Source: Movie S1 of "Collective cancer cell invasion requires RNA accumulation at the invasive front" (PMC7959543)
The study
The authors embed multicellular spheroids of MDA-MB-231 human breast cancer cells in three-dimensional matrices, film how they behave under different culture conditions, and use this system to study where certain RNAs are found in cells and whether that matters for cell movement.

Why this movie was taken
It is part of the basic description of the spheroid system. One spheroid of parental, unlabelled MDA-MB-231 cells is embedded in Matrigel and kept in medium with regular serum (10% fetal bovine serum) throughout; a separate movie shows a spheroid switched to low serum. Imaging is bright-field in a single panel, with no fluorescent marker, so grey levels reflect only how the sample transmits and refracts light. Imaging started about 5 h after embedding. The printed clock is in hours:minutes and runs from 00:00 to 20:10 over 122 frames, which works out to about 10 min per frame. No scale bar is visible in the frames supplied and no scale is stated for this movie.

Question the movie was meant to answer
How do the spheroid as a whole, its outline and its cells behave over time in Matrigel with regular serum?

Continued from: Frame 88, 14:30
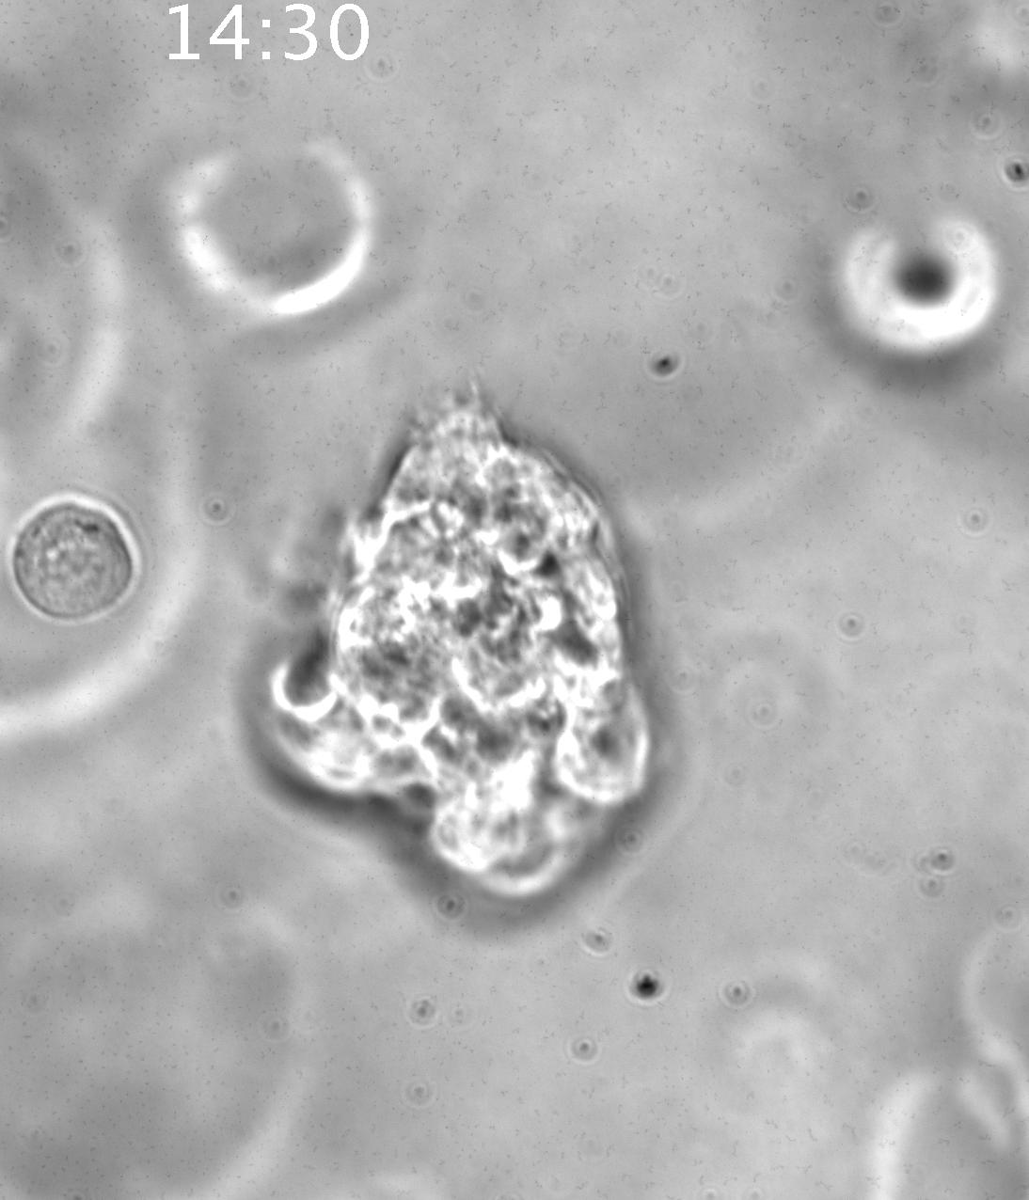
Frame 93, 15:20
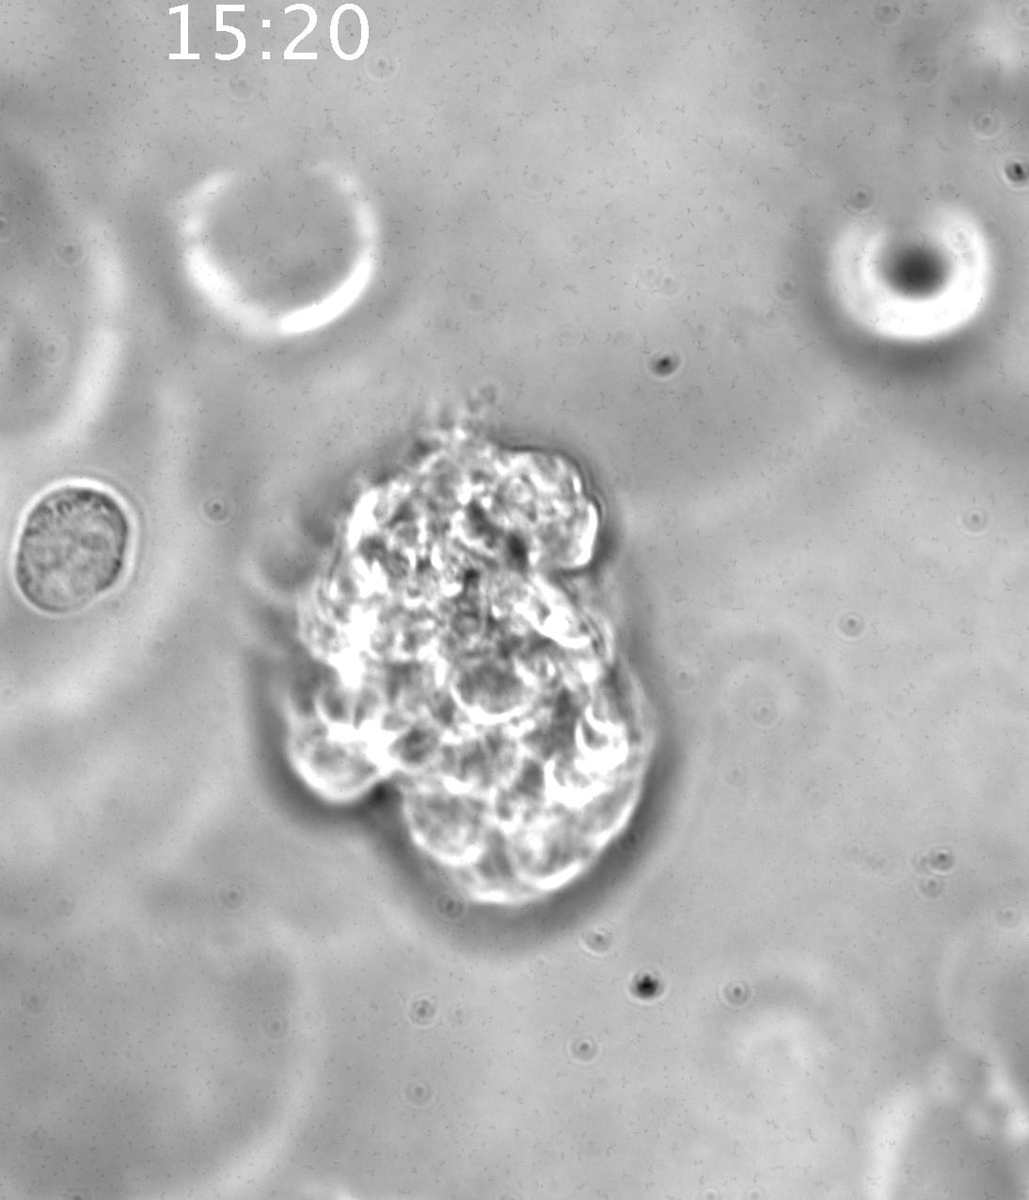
The spheroid reverses its elongation: the upper cone withdraws into a blunt dome and the lower pole fills out, most clearly from 15:00 to 15:20. The cone's fringe stays nearly where it was in the gel while the cell body pulls back beneath it, and from about 14:50 some tips look like small beads. The spikes had first reached past the dome, so they probably began as probing protrusions, gripped the gel and now serve as anchored retraction fibres. Contraction has won over that grip, and the cells did not advance.

The lower flanks stay active. The clear bulge facing the neighbour flattens by 14:50, and one on the opposite flank at 14:40 is gone ten minutes later, as expected of blebs. From 15:00 notches deepen under the upper shoulder and beside the lower lobe, leaving both as rounded lobes by 15:20, which again fits weak adhesion between cell groups.

Blurred processes persist on the flank facing the neighbour without a cell body following. The neighbour becomes oval, shows no division, and has now backed most of the way to where it lay before its approach.

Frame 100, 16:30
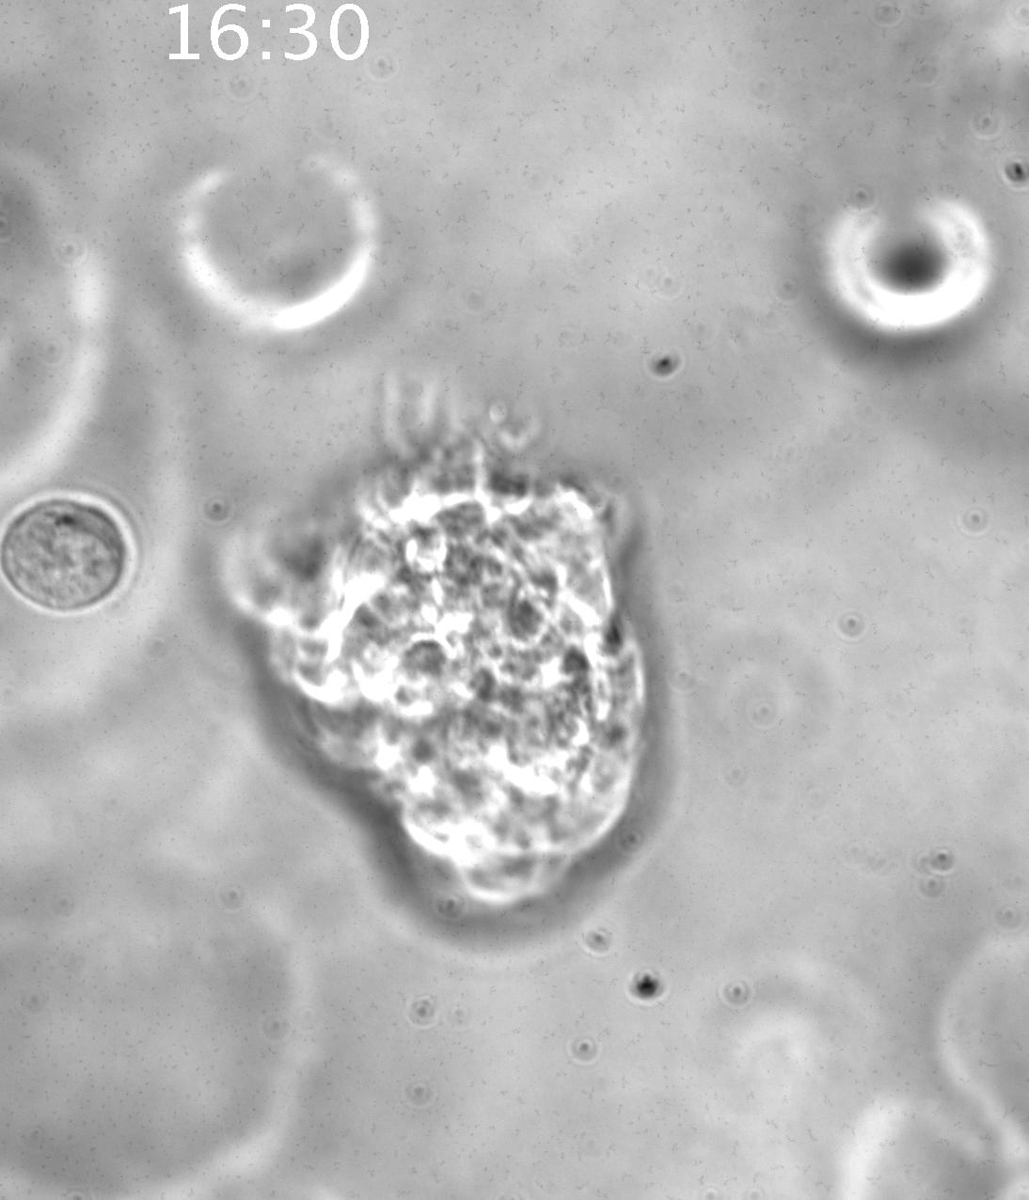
The spheroid pulls its upper end further back while part of its rim pushes toward the neighbour. The notch under the upper shoulder closes by 15:30 and the mass is nearly rounded by 16:00, so that cell group had not separated for good. The upper end then flattens and withdraws by roughly a third of the neighbour's diameter, while its fringe stays in the gel and is exposed as longer, nearly parallel threads by 16:10–16:30. This strengthens the retraction-fibre reading: integrin contacts probably hold the tips as actomyosin draws the cells back.

The lower lobe facing the neighbour persists to 16:10, then becomes part of a sloping flank by 16:20. Just above it, a broad lobe replaces the blurred processes, so a cell body or wide protrusion now seems to follow where I had seen none. Cells may have slid up the flank, or a deeper cell come into view; the lobe remains attached. A small clear bulge also forms at the lower pole.

The neighbour forms a corner around 15:40 and shows a curved line just inside its margin until 16:00, then rounds again. The line could be a cap of clear cytoplasm, a fold or the edge of a second, overlapping cell, so I cannot be sure it is a single cell.

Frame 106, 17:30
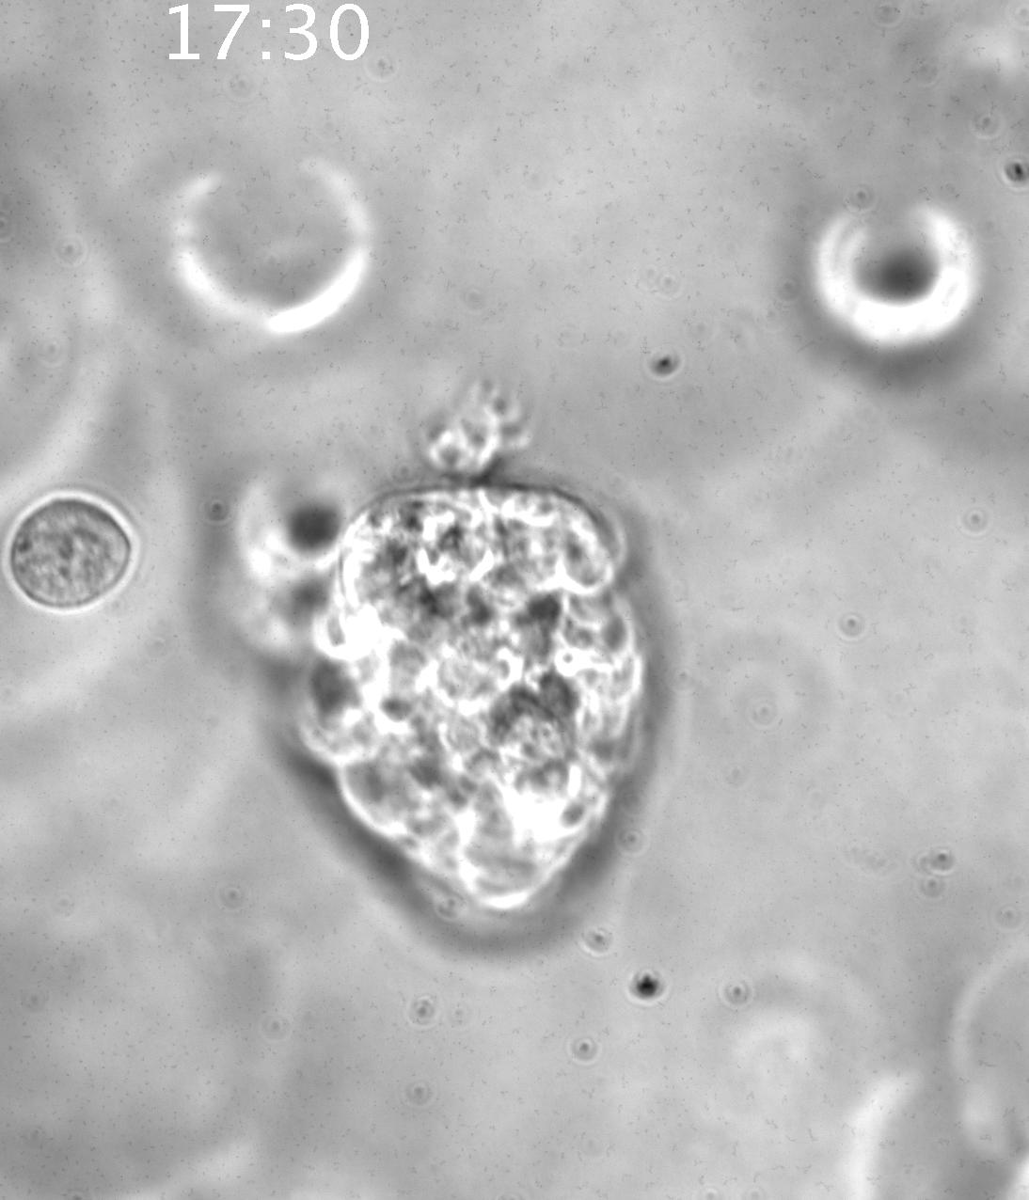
The spheroid draws away from material on two sides, and one rounded body may be its first shed cell. The broad lobe facing the neighbour develops a dark centre by 16:50. By 17:10 it looks like a blurred sphere beside a newly continuous spheroid edge, with a second blurred lobe below it. A weakly adherent cell probably rounded up as the mass contracted away, so the lobe did not lead an advance. It may remain attached at another depth. Its dark core is probably an out-of-focus lensing effect rather than a sign of death, because a separate rounded cell in the gel shows the same dark centre inside a bright ring.

The upper end swells back toward its fringe by 17:00–17:10, then withdraws to a smooth, flat edge by 17:30. The parallel threads give way to a beaded clump on a narrow neck. Retraction fibres may have collapsed or beaded, though blebs or a pinched-off cell fragment would look similar.

The lower pole absorbs its clear bulge and tapers, while rounded compartments show that cells still bulge individually. The neighbour is round for most of the interval, but at 17:20 a notch and a faint line set off a smaller lobe that is gone by 17:30. A bleb, a fold or a second cell would explain this.

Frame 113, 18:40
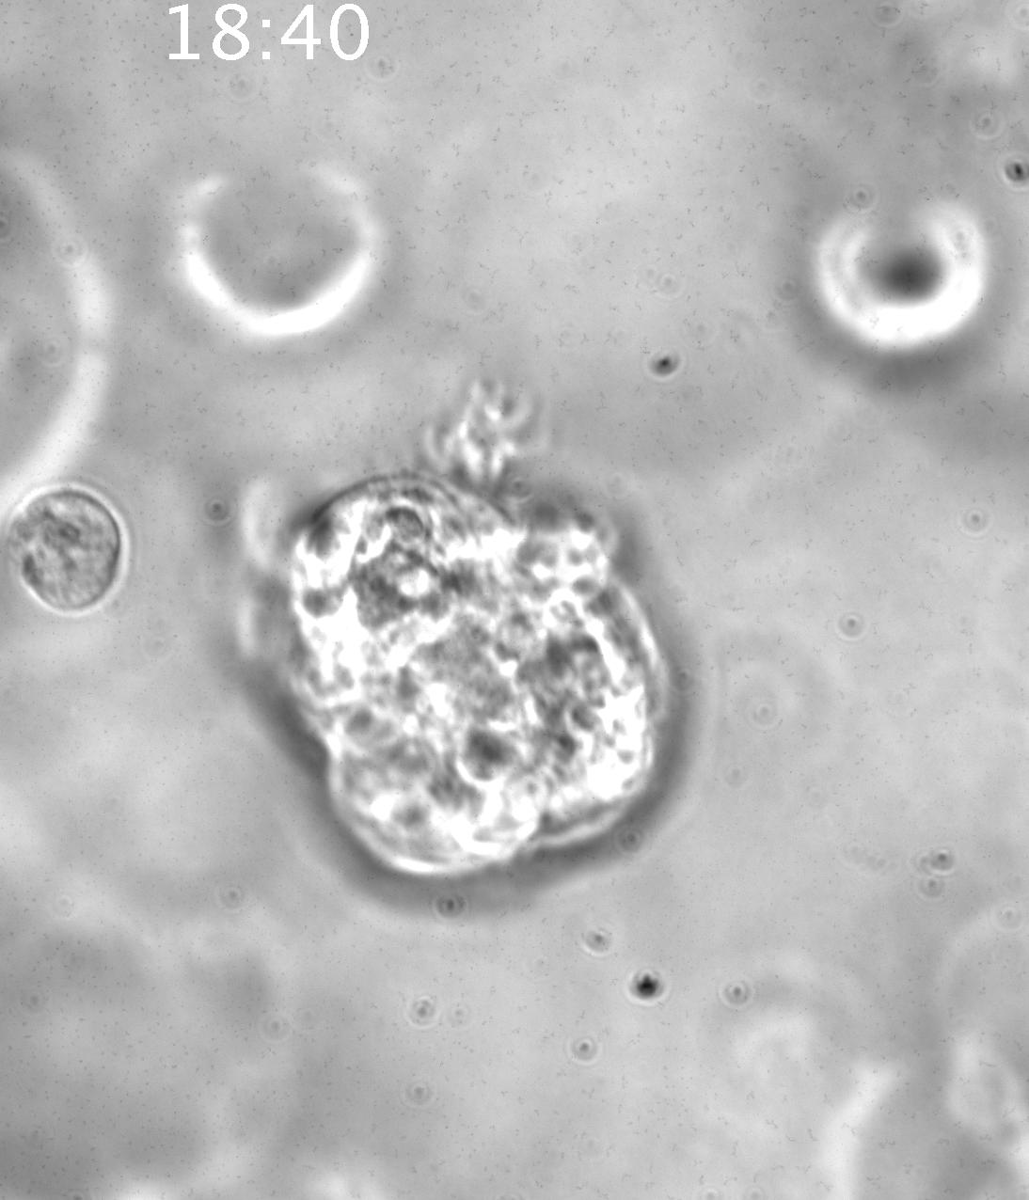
The spheroid gives up its tapered form and becomes broad and blunt again, still as one mass. The lower pole draws in from 17:50 while the flank away from the neighbour bulges outward, and by 18:20 the outline is nearly round. Contraction at the pole probably pushes cells sideways, although turning through depth would look similar. By 18:40 a crease splits the lower margin into two arcs, so weakly joined groups are bulging separately again.

The upper end divides into two rounded lobes by 17:50. One persists as a smooth dome; the other becomes ragged by 18:20. The beaded material above stays in place, as expected of matrix-held remnants of retraction.

The spheroid's edge expands over the blurred sphere until only pale crescents remain by 18:40. I was too ready to call it a possible shed cell: it has not migrated away, and may have been attached or simply lying at another depth.

The neighbour changes most abruptly. Smooth and round at 18:00, it is elongated and indented at 18:10, rough and granular at 18:20, and partly outside the field in both frames. At 18:30 a curved boundary sets off a second body on its far side, and by 18:40 the outline is compact again. It may be dividing, exposing a partner it already had, or meeting a cell from beyond the field; no chromosomes are resolved to decide.

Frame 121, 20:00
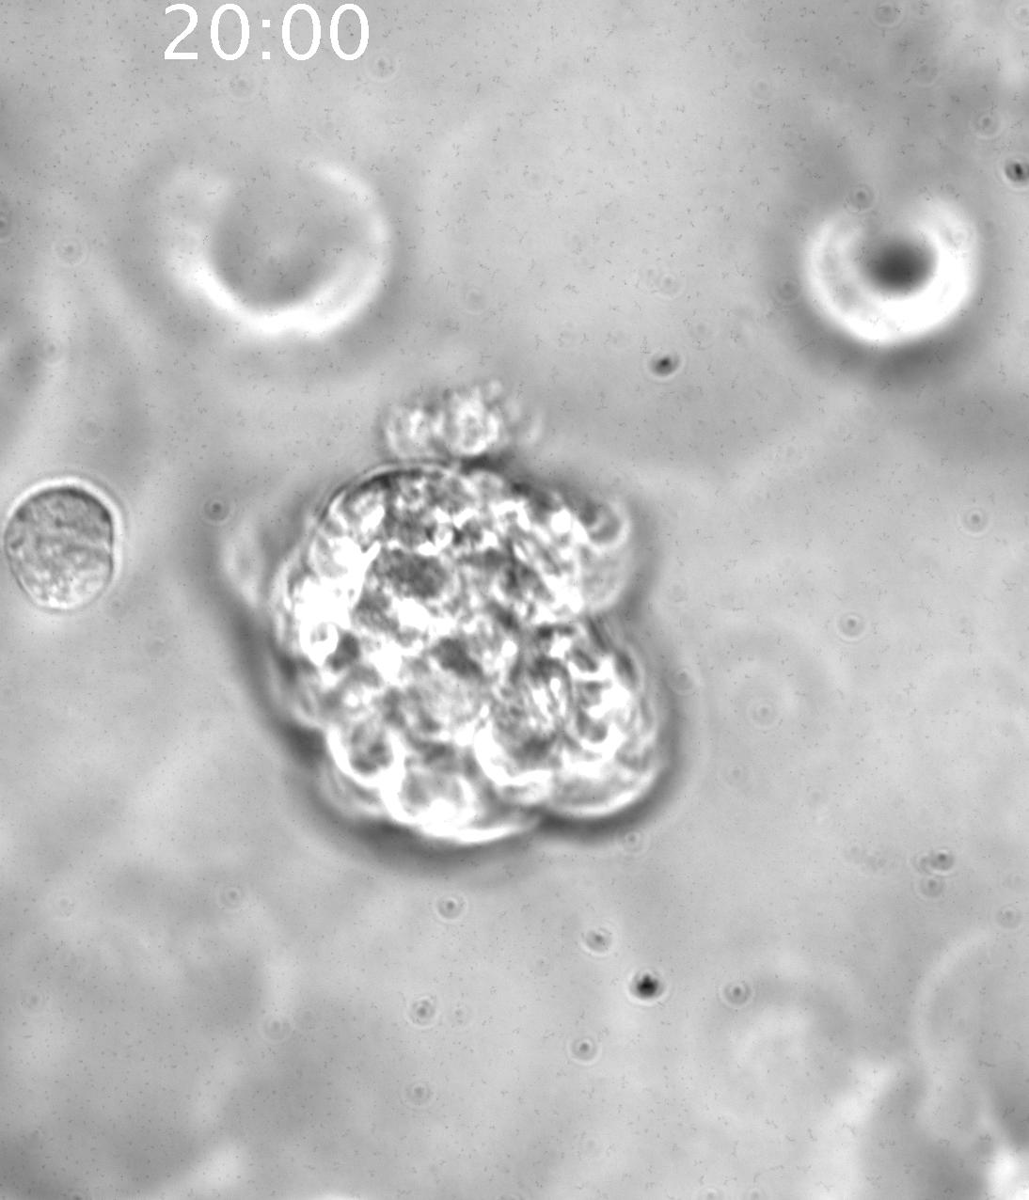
The spheroid pinches into two bulging masses and then partly closes up. From 18:50 both flanks draw in, and by 19:00–19:10 a deep notch separates the upper lobe away from the neighbour from the mass below. By 19:30 the lower mass also splits into rounded lobes. Contraction probably acts across weak boundaries between cell groups, since by 20:00 the waist has filled and the notch is shallow. A smooth, clear cap then covers the upper lobe, either a bleb or a broad protrusion.

The beaded material becomes a row of rounder bodies as the spheroid's upper edge swells up to it. Its remodelling favours membrane-bound fragments or blebbing processes over inert remnants.

The neighbour shows a sharp crease with matching notches at 18:50, splitting it into two rounded halves. The crease is fainter at 19:00, clear but turned at 19:10, and then lost in a round outline. Two adhering cells that roll over one another fit best, whether recently divided or joined earlier, although a surface fold is possible.

After 20 hours of vigorous shape change, the spheroid still shows no clear invasion.

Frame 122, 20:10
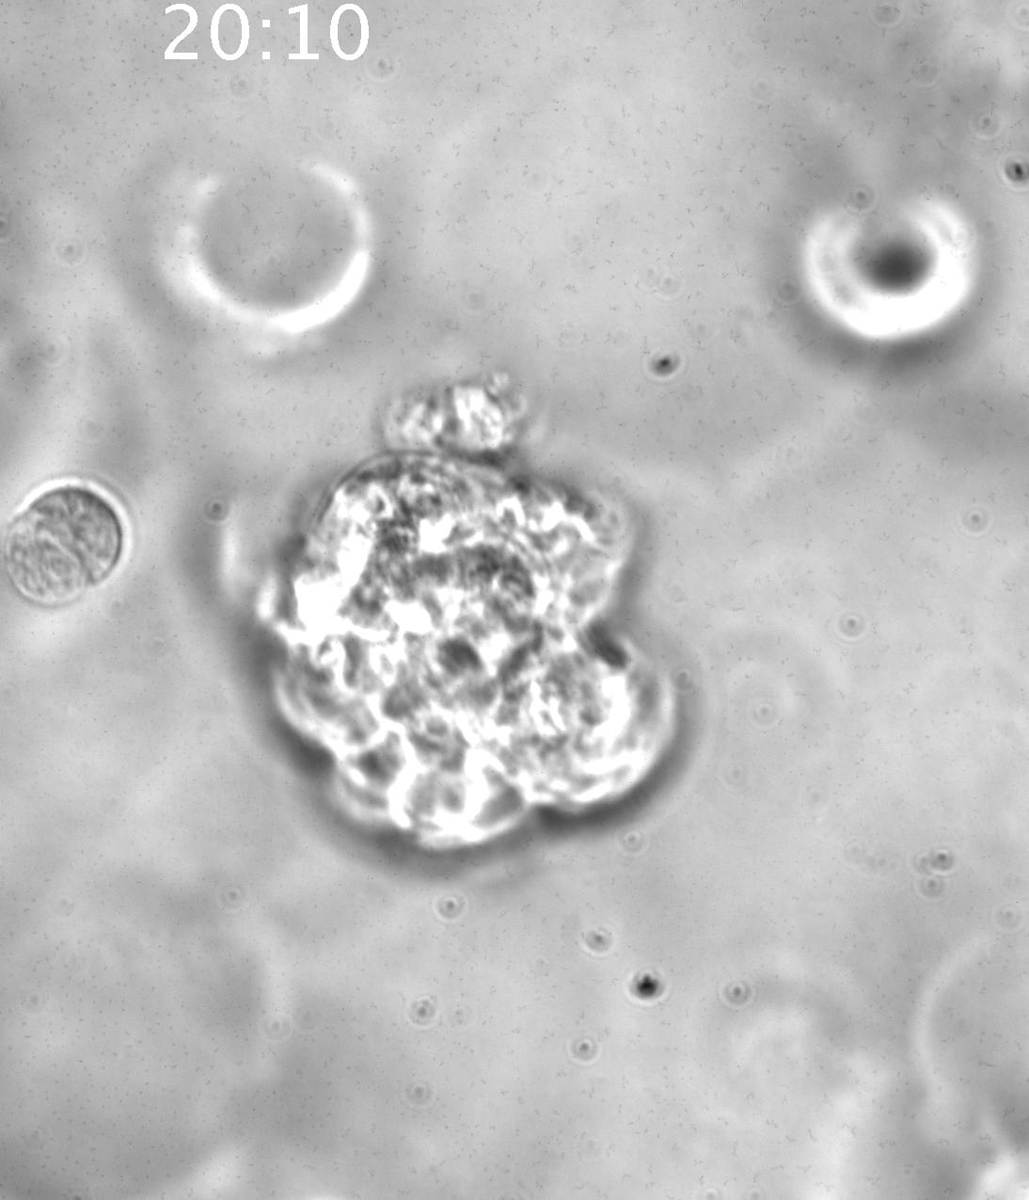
The spheroid ends the movie still deforming: its waist tightens again within ten minutes, so the closing at 20:00 was only a pause. The notch away from the neighbour deepens between the upper and lower lobes, and a new indentation opens on the opposite flank, with smooth-edged bulges below both. Contraction across the weakly joined middle probably squeezes cells or cytoplasm into those bulges. The clear cap on the upper lobe fills with textured cytoplasm, which fits a bleb or short-lived protrusion being refilled, although cells shifting in depth would look similar.

The neighbour again shows a crease, now with small dents where it meets the outline. Its return favours two adhering cells over a surface fold, though no division was seen. The beaded bodies stay above the spheroid without advancing.

Over 20 hours in regular serum, this spheroid has reshaped constantly yet stayed together, with no clear invasion in this focal plane.

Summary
This spheroid behaves as a cohesive but constantly deforming group of cells whose rim tests the gel without advancing through it. Cortical tension, cell-cell adhesion and matrix grip probably compete, which would let its shape swing both ways. Smooth, granule-poor margins swell and fill with granular cytoplasm (first hour, 02:00–02:20, 06:30–06:40), as slow blebs or short-lived lobes would. The main mass is nearly round around 05:00 and 10:00, knobbly by 11:50, tapered by 14:30, and nearly round again at 18:20. It then pinches, partly fills in at 20:00, and tightens again by 20:10.

Matrix contact produces only temporary processes. Spikes reach past the upper end at 14:10; as that end draws back to 16:30 their tips stay in place as parallel threads, probably anchored retraction fibres. Some tips look beaded from 14:50, and a beaded clump replaces the threads by 17:30. Outline features do not travel steadily around the rim, so in-plane rotation explains little of the reshaping; crawling cells and turning through depth remain possible. A separate neighbour extends a process, moves toward the spheroid, then withdraws the process and backs away.

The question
In regular serum, the spheroid stays together for 20 h. Its outline alternates between smooth and lobed, and its rim protrudes without forming a sustained invasive strand or clearly releasing a cell. Its outlined area fluctuates by about a tenth and ends no larger than it began, though profile area cannot report cell number. In the companion movie, one spheroid switched to low serum grows a fringe of fine processes by about 3 h and many long strands by about 12 h. This agrees with other work in which serum withdrawal induces collective invasion of such spheroids, dependent on E-cadherin (PMC10411857). This spheroid's threads therefore resemble early protrusions there, but are not followed by cells.

The movie answers the question well for whole-spheroid behaviour. Frames at 00:00, 06:40, 11:50, 16:30 and 20:10 show cohesion and repeated reshaping clearly. Individual cell paths, division and turning through depth remain unresolved, because cells overlap in one unlabelled plane. The focal level and brightness also drift, so the bright-edged compartments of the later hours are not by themselves evidence that cells rounded up. One spheroid per condition cannot show what is typical.

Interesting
1. The withdrawing upper end leaves threads (16:30) that give way to rounded bodies (20:10). These may be retraction fibres with migrasome-like vesicles, which in other work form at the tips or junctions of such fibres (PMC11473597), or blebs or shed cell fragments. I am fairly confident of retraction, but unsure what the bodies are. Confocal imaging with membrane, integrin and DNA labels, plus annexin V, would separate these.

2. Swell-and-fill lobes recur and are absorbed. They could be pressure-driven blebs or actin-rich lobes; my confidence is moderate for a protrusive process and low for its type. Membrane and F-actin reporters would show whether actin is missing at first, and ROCK or Arp2/3 inhibition would test which machinery drives them.

3. The neighbour deforms sharply at 18:10–18:20, partly outside the field, and then shows a crease at 18:50, turned at 19:10, and again at 20:10. Two adhering cells seem likelier than a fold, with moderate confidence. They may have just divided, met at the field edge, or been paired earlier, since brief internal lines appear at 16:00 and 17:20. Three-dimensional imaging with histone and membrane labels would reveal cell number, any division and rotation.

